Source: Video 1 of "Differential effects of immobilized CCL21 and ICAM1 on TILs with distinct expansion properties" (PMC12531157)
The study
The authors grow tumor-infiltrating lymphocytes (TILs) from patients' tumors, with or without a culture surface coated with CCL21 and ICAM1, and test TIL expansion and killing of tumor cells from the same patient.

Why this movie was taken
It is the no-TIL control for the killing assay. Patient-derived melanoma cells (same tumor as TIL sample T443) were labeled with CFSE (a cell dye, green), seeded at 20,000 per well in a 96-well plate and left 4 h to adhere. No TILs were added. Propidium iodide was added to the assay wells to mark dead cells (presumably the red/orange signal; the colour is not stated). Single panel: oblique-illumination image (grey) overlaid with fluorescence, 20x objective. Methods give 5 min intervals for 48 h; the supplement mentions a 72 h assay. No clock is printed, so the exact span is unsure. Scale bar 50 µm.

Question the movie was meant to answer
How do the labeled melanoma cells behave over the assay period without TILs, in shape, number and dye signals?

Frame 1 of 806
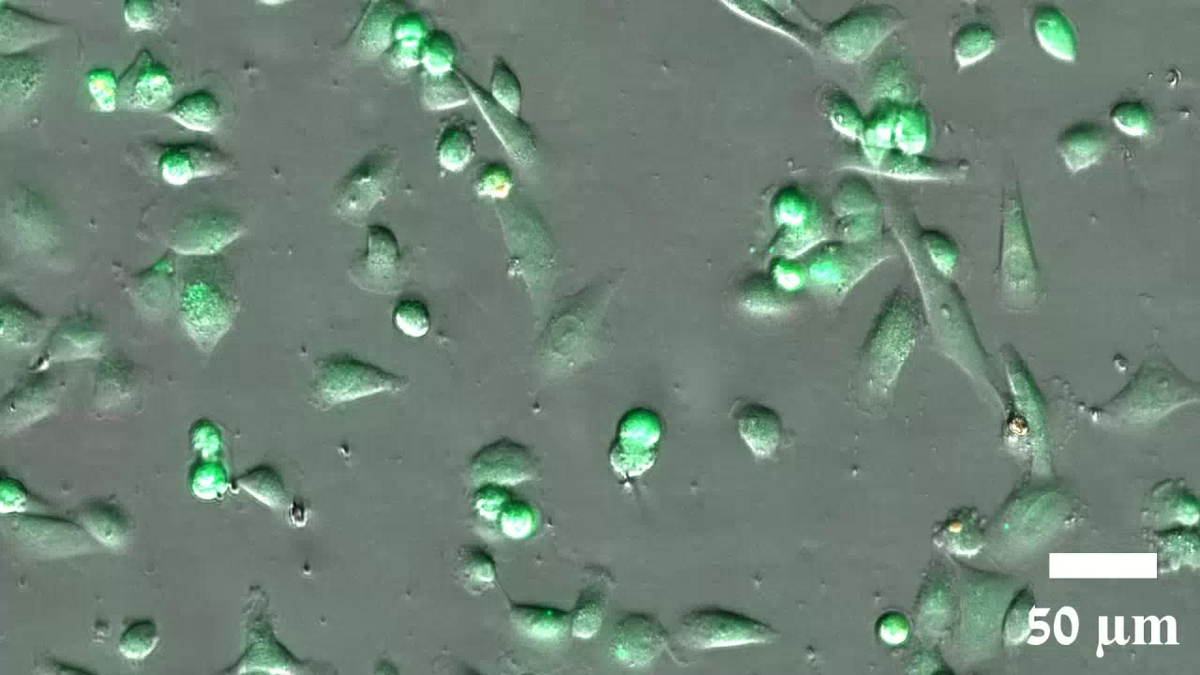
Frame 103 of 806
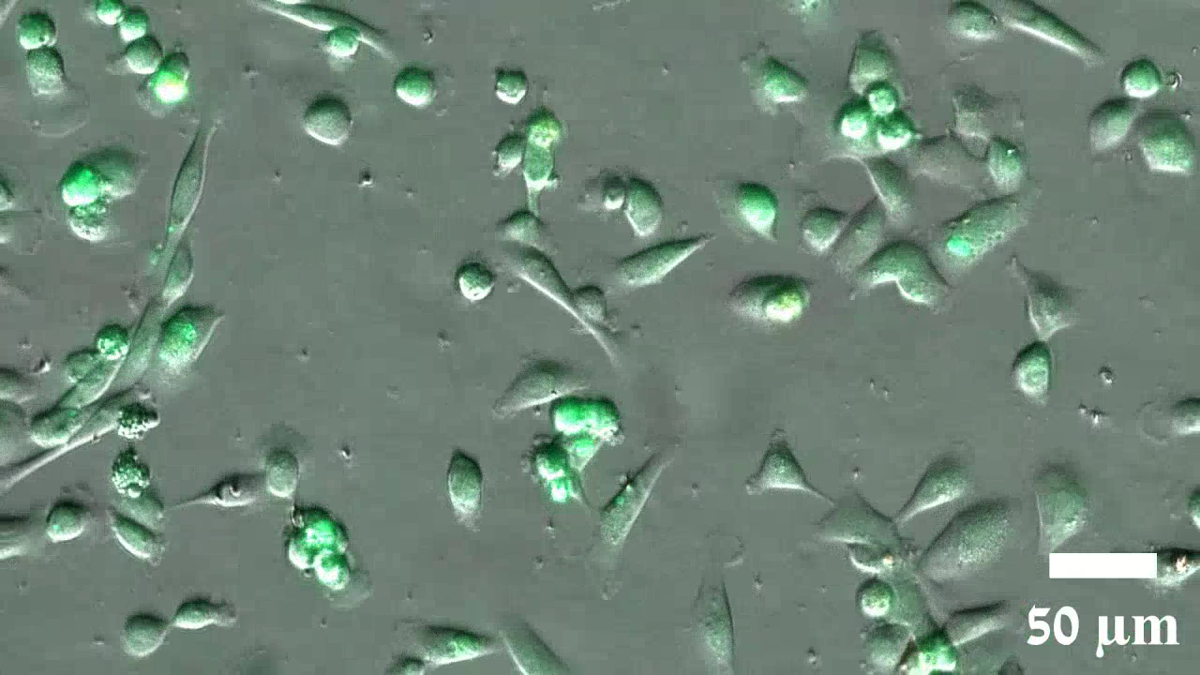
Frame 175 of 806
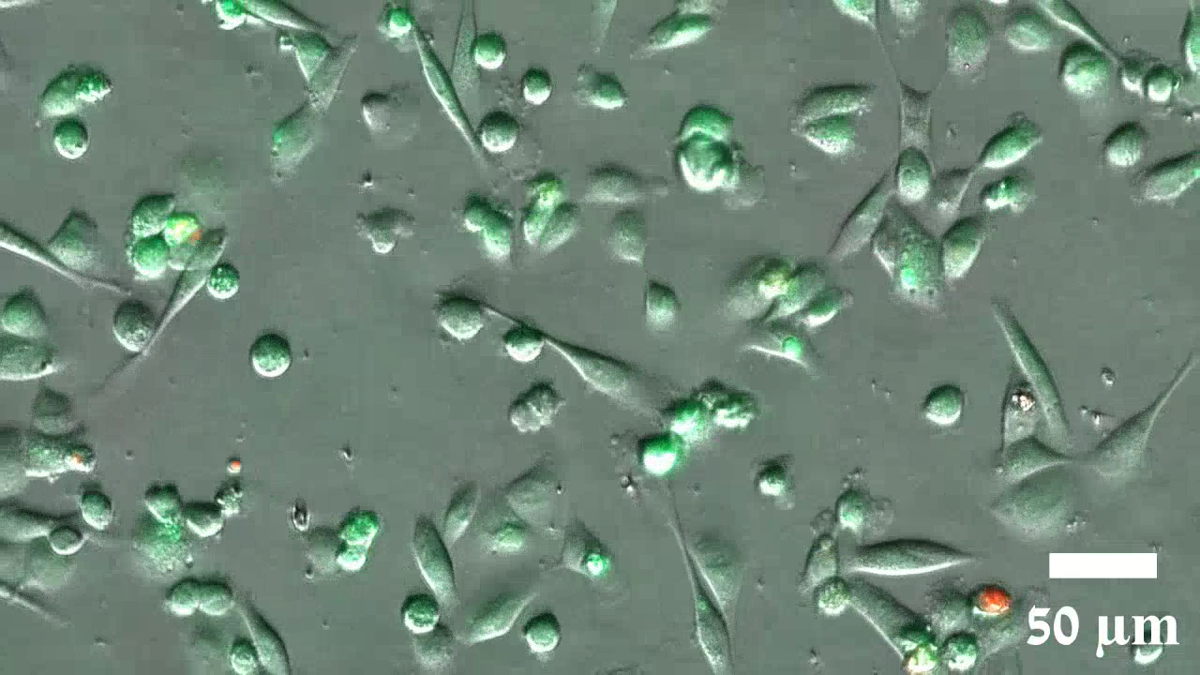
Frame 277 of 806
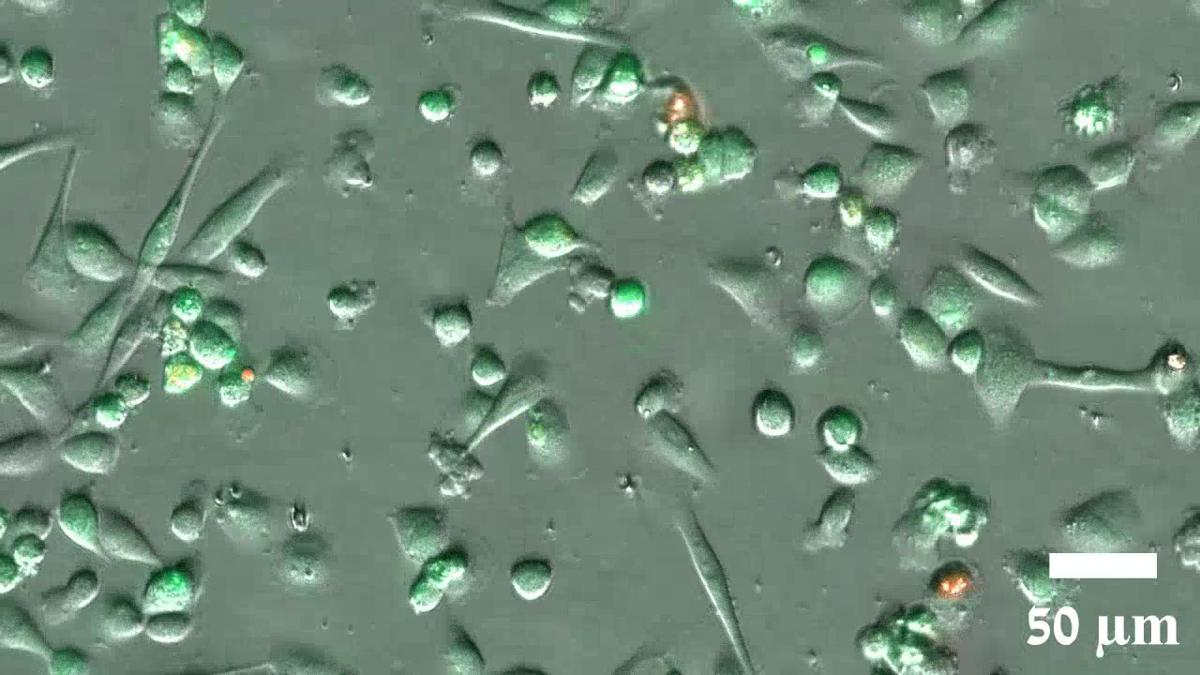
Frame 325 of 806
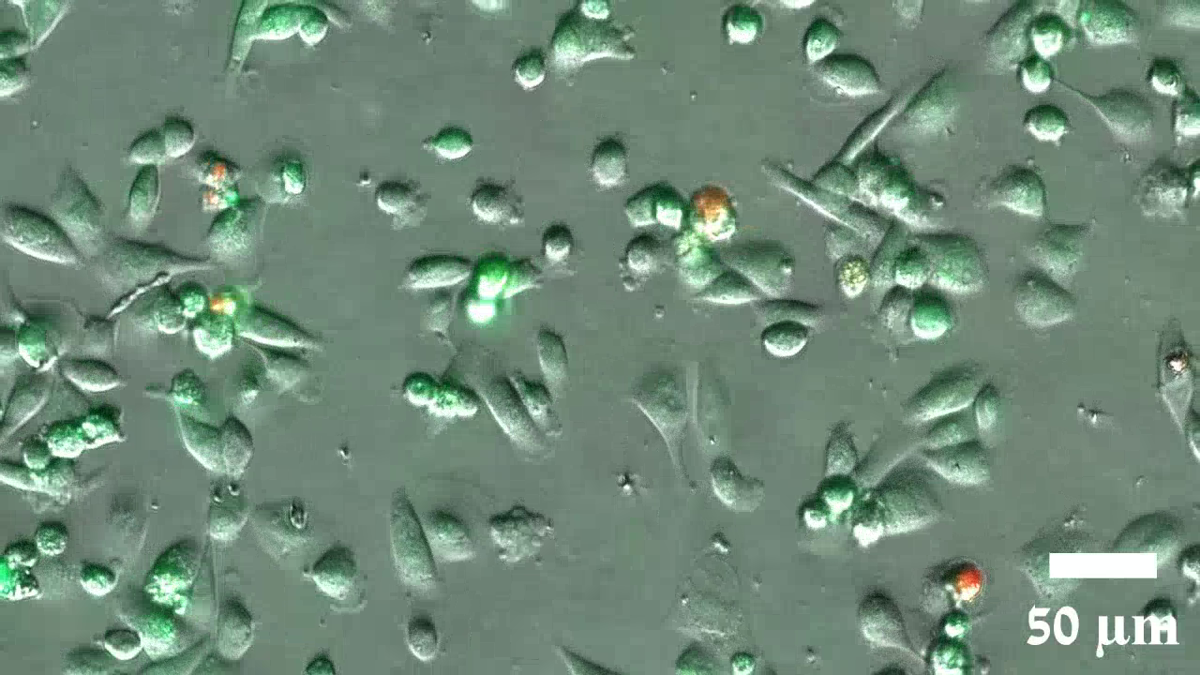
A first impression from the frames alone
Both daughters of a division round up and bleb together about 75 min after cleavage. Seen: a spread cell rounds, cleaves, and its daughters briefly flatten. Both then bleb coarsely at nearly the same time while excluding PI. No TILs are present, so the killing assay already contains a death programme coupled to division. Inference: the mother probably passed on the trigger (a mitotic error, DNA damage, CFSE or light stress), because independent random failure would rarely hit both sisters together. In other cell lines, sister cells often share death timing. A second lineage repeats the pattern (reported separately). Two cases give no rate.

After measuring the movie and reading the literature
Newborn sister melanoma cells die in step
In a culture with no immune cells added, two of five clearly seen melanoma cell divisions ended with both daughters collapsing into blebs together within about 40-70 minutes, and dead-cell dye appearing hours later at nearly the same time for both; the cause is unknown.

The event is real, but its cause is untested and the sample is small: 2 of 5 clear divisions in one movie. No chromatin or caspase signal exists, no complete census was achieved, and the detector failed in Movies 2 and 4, so neither a rate nor repetition elsewhere can be claimed.

A spread melanoma cell rounds up by frame 75, cleaves at about 85, and its daughters flatten at 91-95. At 97 both contract and at 99 both are covered with coarse blebs. At the stated 5 min per frame this is about 70 min after cleavage, with no resolvable lag between sisters. They do not respread.

The reader stopped at 103. PI is excluded for a further 5 h. At 163 red signal appears in sister A and in a small fragment touching sister B, both for the first time. The fragment later floats off and B's main body stays without clear red, so the dye match is between A and a piece beside B. A thin thread links the bodies at 109-121 and, with a bead, at 147-155, then disappears.

A second lineage repeats the pattern: cleavage at 469, both daughters blebbed by 477, PI in one at 555 and the other at 559. It hardly flattens first, so it may not be an identical process. Three other divisions, cleaving at 123, 171 and 185, also bleb at cytokinesis, but the daughters smooth out or crawl and are not seen to die in the unequal periods followed. The paired collapse is therefore not ordinary post-mitotic blebbing.

A trigger set before or during division fits best, since two lineages far apart in time and place are each matched early and late. Lineage 1's mitosis, about 50 min, was no longer than that of a surviving division, which speaks against prolonged arrest. Missegregation, old DNA damage, and dye or light stress cannot be separated. An uncut bridge is a possible alternative for lineage 1 only; the thread may be an ordinary midbody or retraction fibre.

The supplement describes this control as 'continued growth and viability', and the passages searched do not mention divisions or spontaneous deaths. The relevant supplementary figure could be read only by its legend; Figure 7 shows only TIL cytometry. Matching sister death times are known under drugs in colon cancer (PMC6299096) and leukaemia (PMC6303304). What remains is two well-followed examples in untreated patient-derived cells. The modest practical point is that some target-cell death in this well followed division with no TILs present.

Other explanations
1. Ordinary post-mitotic blebbing with respreading: rejected for these two pairs (<3%); they shrink, do not respread and PI-positive material follows. The other three divisions show ordinary blebbing.
2. Shared local insult, such as debris, light or neighbouring cells (about 15%). For: CFSE and repeated fluorescence exposure; lineage 2's mother was attached to a bright round cell that later looks irregular itself. Against: neighbours of lineage 1 stay spread and motile in the same light. Not tested.
3. Incomplete separation, with death spreading through a shared bridge (about 15%). For: a beaded thread between the dying sisters to 155. Against: first clearly seen after blebbing, so it may be a retraction fibre or ordinary midbody bridge; PI signal appears after it has gone; no thread established in lineage 2. Not tested.
4. Two independent deaths coinciding (about 5%). Against: early and late markers match in both pairs. A proper test needs a full census, which was not achieved.
5. Mistracking, not sisters (<3%): both daughters are visible in every sampled frame 83-105.
6. Imaging artefact (<2%): no frame jump over 53-139 and neighbouring cells look normal.

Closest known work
Nearest: PMC6299096 (opened, passages): HCT116 colon cancer lineages; sister death times under cisplatin correlate (rho about 0.64, 93 pairs), sister fates similar, not explained by proximity. Same: sisters share death fate and timing. Differs: drug-induced, many pairs, another tumour. What is left as new: two examples in untreated patient-derived melanoma, within about 40-70 min of cleavage, with matched late PI signal.
PMC6303304 (opened, passages): leukaemia cells with vincristine; time-to-death strongly correlated between sisters. Differs: anti-mitotic drug, non-adherent cells.
PMC4506520 (opened, passages): induced missegregation gives p53-mediated post-mitotic apoptosis. Differs: induced, effects 24 h or later, no sister timing in the passages read.
PMC6039982 (abstract only): pedigree correlations in toxin-exposed A549 cells.
PMC8699595 (abstract only): abscission checkpoint; background to the thread.

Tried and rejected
A full division census was tried with template matching. It also flags interphase round cells, the first two versions missed known divisions, and the third showed 117 of 238 candidates with the lineage 1 mother not flagged, so no rate is claimed. Four more candidates were followed: one is a clear division with surviving daughters; the rest could not be scored. A single cell blebbing from about 267, with no sister identified, was not counted: not every coarse-blebbing cell is one of a pair. The pair at 185 first looked like a third synchronous death but both stay intact and motile. The idea that both whole cells turn PI-positive in lineage 1 was rejected. Detection in Movies 2 and 4 failed. The supplement's figure could not be viewed.

